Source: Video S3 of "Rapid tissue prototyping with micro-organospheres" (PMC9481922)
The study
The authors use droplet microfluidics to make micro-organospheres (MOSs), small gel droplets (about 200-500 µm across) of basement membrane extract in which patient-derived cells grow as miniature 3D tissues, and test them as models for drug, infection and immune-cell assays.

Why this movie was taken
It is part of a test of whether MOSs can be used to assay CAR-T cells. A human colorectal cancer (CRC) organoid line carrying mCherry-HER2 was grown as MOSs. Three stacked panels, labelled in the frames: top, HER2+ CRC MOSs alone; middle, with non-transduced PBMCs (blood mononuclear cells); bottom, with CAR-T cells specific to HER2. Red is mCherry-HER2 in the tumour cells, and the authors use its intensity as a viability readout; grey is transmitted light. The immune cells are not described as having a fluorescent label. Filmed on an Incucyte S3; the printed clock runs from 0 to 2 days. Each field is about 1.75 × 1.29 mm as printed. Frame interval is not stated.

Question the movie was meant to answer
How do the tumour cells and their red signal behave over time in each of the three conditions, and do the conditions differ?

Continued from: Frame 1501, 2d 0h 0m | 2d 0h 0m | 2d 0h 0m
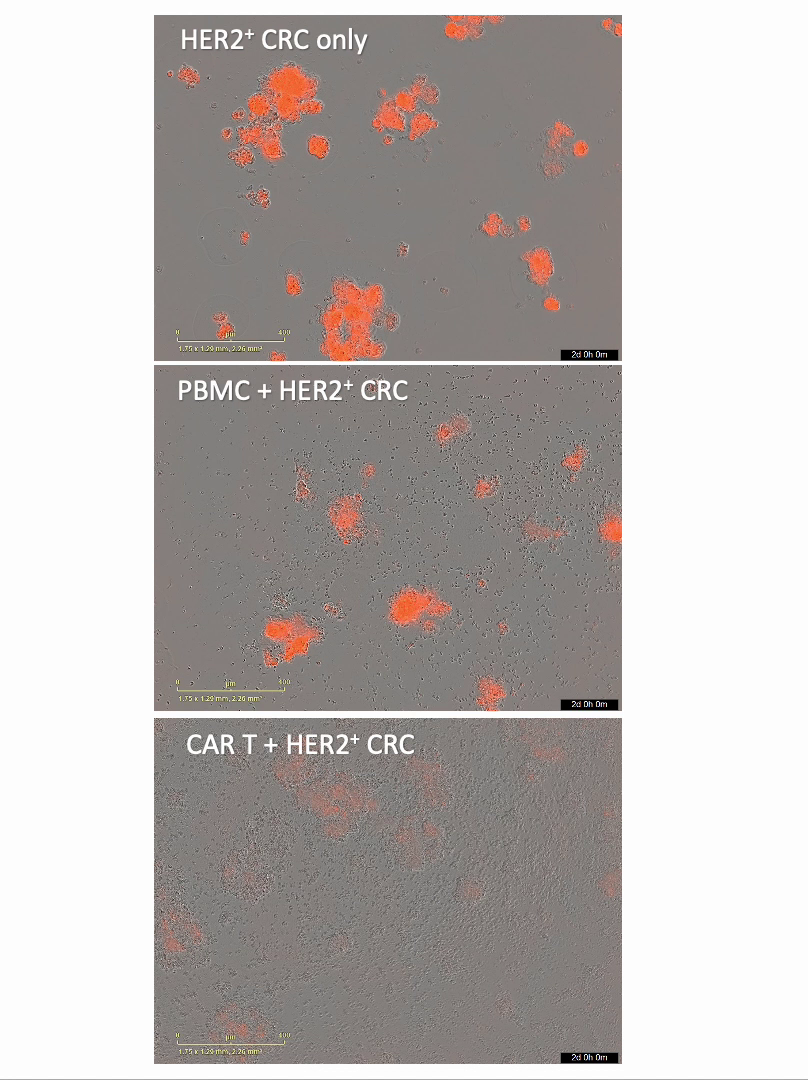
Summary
Colorectal tumour cells grow as adherent epithelial clusters in gel, and their mCherry-HER2 reports both viability and the CAR-T target. Alone, they grew and consolidated over 48 hours: total reporter nearly doubled, mostly as a larger positive area, and separate lobes gathered into bigger, bright bodies, probably through adhesion, contraction and growth. The largest group still showed a gap at 48 hours, and a few clusters turned grainy and dim.

Beside PBMCs, the main clusters also tightened, and reporter rose by about a quarter in the first day, then plateaued. Several small clusters became dim and grainy, but the main bodies kept their reporter. Many PBMCs stayed scattered, while grains around the main bodies thickened from about 1.4 to 2 times the density found well away.

With CAR-T cells, mCherry fell from the first hours: about a third was lost by 7 hours, half by 13 and nearly three quarters by 23. About a twentieth remained at 43 hours, and the loss then nearly levelled off, leaving granular mounds with weak haze. Additive damage from repeated T-cell contacts, known from other solid-tumour cells [PMC8410835], would fit this slow erosion, although single-cell contacts were not resolved.

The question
The conditions differ. Compared with its own start, reporter nearly doubles in tumour alone, rises by about a quarter and then plateaus beside PBMCs, and falls by about 95% with CAR-T cells. The final frame shows all three endpoints together; the CAR-T frames at 7, 23 and 43 hours show the gradual course. The gains in the controls make bleaching an unlikely cause.

The movie answers clearly how the reporter behaves, but only partly why. The CAR-T well began with softer-looking tumour and far denser immune cells, each condition is one field, and reporter loss could include HER2 downregulation. Very bright and very dim signals are compressed by the display, so the percentages are approximate. It supports CAR-T killing without isolating HER2 specificity.

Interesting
1. Granular mounds persist where the tumour lost its reporter, and at one site an open ring of grains about 250 µm across filled in by 7 to 13 hours and became a packed disc. T cells may be covering or entering a gel droplet. I am confident of the filling but unsure of the depth and contents. Confocal imaging of labelled T cells, with a HER2-independent tumour label and a death dye, would separate T cells, dead tumour and HER2-low survivors.

2. Rounded, mCherry-poor aggregates in the CAR-T well wander, often to and fro. Some leave the field, and one appears to dock on a tumour group between 14 and 15 hours and stay. This could be chance transport by fluid followed by adhesion, or directed movement. I am fairly confident of the docking, not of its cause; faster imaging of labelled T cells, with and without HER2 on the tumour, would test it.

3. Grains build up around tumour beside PBMCs, but not around tumour alone, and the rise in reporter stops at about the same time. This could be PBMC gathering with weak alloreactivity, or shed tumour cells and an unrelated field difference. The build-up is fairly clear, its cause is not. In another organoid system, CAR-T cells gathered near organoids more than non-transduced T cells did [PMC13563877]. Labelled, donor-matched PBMCs, MHC blockade and a death dye would distinguish these.

